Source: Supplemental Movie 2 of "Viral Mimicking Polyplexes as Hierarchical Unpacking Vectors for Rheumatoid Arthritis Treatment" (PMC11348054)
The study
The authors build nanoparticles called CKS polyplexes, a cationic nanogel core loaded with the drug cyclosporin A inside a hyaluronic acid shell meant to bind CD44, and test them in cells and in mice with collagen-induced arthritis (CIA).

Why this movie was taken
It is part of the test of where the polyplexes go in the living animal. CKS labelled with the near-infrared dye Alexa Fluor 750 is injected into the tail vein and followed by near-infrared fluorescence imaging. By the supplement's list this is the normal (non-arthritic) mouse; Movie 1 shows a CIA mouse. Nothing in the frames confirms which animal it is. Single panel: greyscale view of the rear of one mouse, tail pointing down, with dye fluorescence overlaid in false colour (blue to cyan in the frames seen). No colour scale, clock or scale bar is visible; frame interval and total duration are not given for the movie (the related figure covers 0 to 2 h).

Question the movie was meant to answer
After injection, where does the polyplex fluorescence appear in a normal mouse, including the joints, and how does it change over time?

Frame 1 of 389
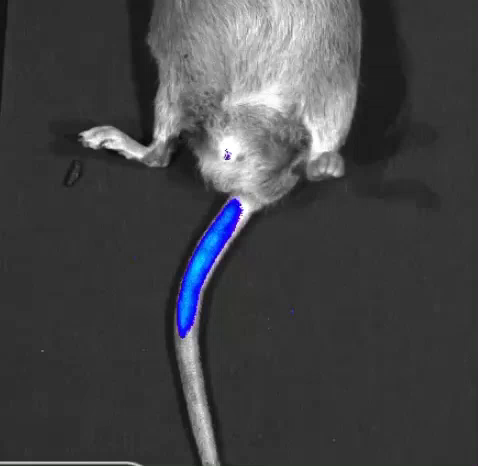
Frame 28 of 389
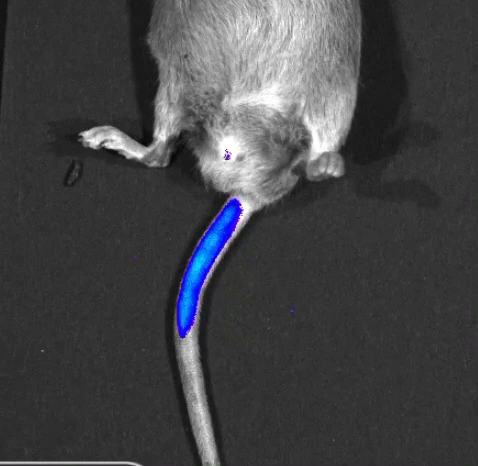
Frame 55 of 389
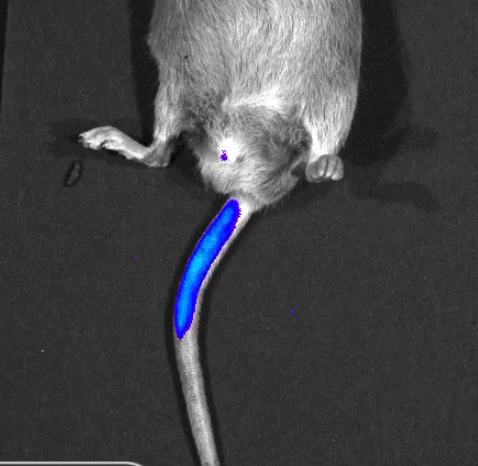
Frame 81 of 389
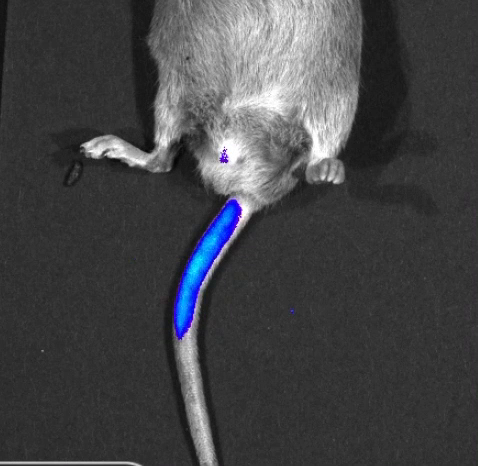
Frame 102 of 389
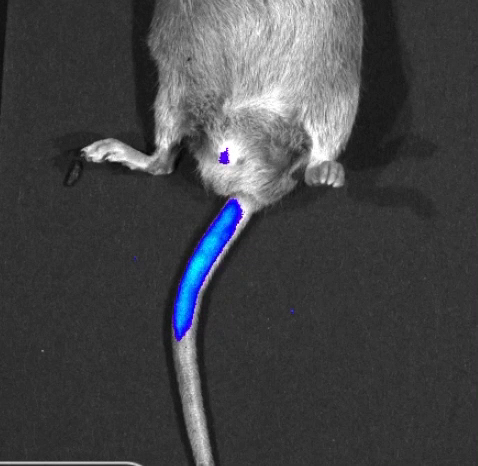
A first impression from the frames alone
The tail depot brightens for most of the movie instead of washing out, then levels off. Seen in frames: the labelled stretch stays in place while its brightest core grows about fivefold in area (per the notes), in steps at new exposures (largest near 58, 86 and 141). It plateaus after about 280. The off-body specks do not follow this rise closely. Established: a bolus in an open vein should be cleared quickly, and crowded dye can be quenched. Inference: polyplexes are held in or around the vein, and the dye either spreads toward the skin or is dequenched as the hyaluronic acid shell or particle loosens. The second option would make the tail an unplanned readout of unpacking at the injection site. An exposure or display drift is not fully excluded.

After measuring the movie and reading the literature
Leftover dye in tail brightens about ten percent
After a tail-vein injection in one mouse listed as normal, dye stays in the tail and its displayed signal rises by only about a tenth; the apparent fivefold growth comes from a colour threshold, and slow drift of the lamp or camera could explain much of the rise.

The decisive tests cannot be run here: raw radiance with exposure settings, a fluorescent standard in view, a free-dye control and tail histology. The cause of the brightening is therefore untested.

What is seen is plain. A bolus in an open vein should leave the tail quickly (established knowledge). In the mouse listed as normal, dye stays along the proximal tail through about 14 exposures, and Fig. 5a shows the same from 0 to 2 h. Movie 1 also keeps dye in the tail and brightens, making 2 of 2 mice. It is not specific to the normal animal.

The brightening is small. The bright core grows about 5.5-fold, but that counts pixels crossing a colour boundary. On an approximate by-eye calibration to the Fig. 5a bar, tail signal rises 10-12% and then levels off. It is steady within exposures and steps between them, so compression is not the cause.

Is dye spreading within the tail? Some evidence says so. Between the exposures at frames 280 and 363 the proximal bands fall about 2%, while the distal bands rise 1-5%, with no axial slide of the tail. Against that, the apparent creep toward the tip over the whole movie is mostly not dye movement. The tail slides about 3 px along its axis, and a 4 px shift makes the distal rise equal to the rise elsewhere; only 3-5 px of front advance remain. All Movie 1 tail bands rise to the end, so the late divergence does not repeat there.

Instrument drift is equally likely. Off-body specks follow the tail across exposures (r = 0.89), contrary to the first reader, though not step by step (r = 0.07). The off-body pellet in Movie 1 rises 19-25% beside a tail rising 46% (r = 0.97 in level, 0.03 on differences), but may itself carry dye. Drift is not the whole story: the perineal spot rises only about 4%, and the Movie 1 right paw declines while the tail rises.

Dequenching remains possible but weak. Dye sits on the core polymer PK-BPY (Fig. S9 legend), and strongly self-quenched probes can brighten far more (PMC4273092).

The authors display the tails without remarking, in the passages read, on retention. Leakage at tail-vein injections is common (PMC4635168). This is an ordinary retained dose with a modest, ambiguous rise. Its main use is as a caution that some injected material had not left the tail by the end of each movie.

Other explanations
1. Slow lamp, gain or display drift as main cause, about 0.4 (equal to the best explanation). For: specks track the tail in Movie 2 (r = 0.89); the Movie 1 pellet tracks the tail (r = 0.97 in level, r = 0.03 on differences); tail and pellet both dip after the first exposure; brightness quantiles of the tail rise nearly uniformly, 1.07-1.13; distal excess vanishes with a 4 px shift. Against as the only cause: late proximal fall with distal rise; perineal spot about +4% beside tail +11-12%; Movie 1 right paw falls about 7% after frame 390 while tail and pellet rise; Movie 1 tail +46% against pellet +19-25%. The pellet may carry real dye (urine), so it is not a clean standard.
2. Dequenching as shell or particle loosens (the first reader's option), about 0.08. For: known for over-labelled probes (PMC4273092). Against: dye was put on core polymer PK-BPY (Fig. S9 legend); the rise is 10%, not severalfold; no quenching test found. Not excluded.
3. Tail movement or roll, about 0.07 for the brightness rise. Roll not seen; sliding does explain most of the apparent creep.
4. Codec or false steps: rejected. Remainder about 0.05: other causes.

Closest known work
Nearest: PMC4635168 (opened, passages): tail-vein injection in nude rats for PET; extravasation in more than 50% of injections, never above 20% of dose. Same: injected dose left at the tail. Differs: radiotracer, no fluorescence time course. What is left as new: only a small, ambiguous rise of retained polyplex signal.
PMC4273092 (opened, passages): self-quenched sCy7 enzyme brightens on degradation, maximal about 6 h after i.v. injection. Differs: designed probe, mainly liver.
PMC3744037 (opened, passages): intradermal ICG in rat tail visible for over 2 weeks. Differs: deliberate intradermal dose.
PMC8654485 (opened, passages): NIR tracers leave mouse tail interstitium by lymphatic and venous routes. Differs: small tracers.
PMC7829952 (opened, passages): labelled liposomes in arthritic and healthy mice; no tail signal described in the passages read.

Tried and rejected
Thresholded core area as a measure (turns about 10% into 5.5-fold). Creep toward the tip as strong evidence for dye spread: narrowed after the slide and gain controls. Single-gain drift as the complete account (late opposite trends, Movie 1 paw). Tail roll. Codec noise. Specks and pellet as clean standards. Searches for tail depot brightening found no direct match; a search for imager lamp drift gave nothing usable.

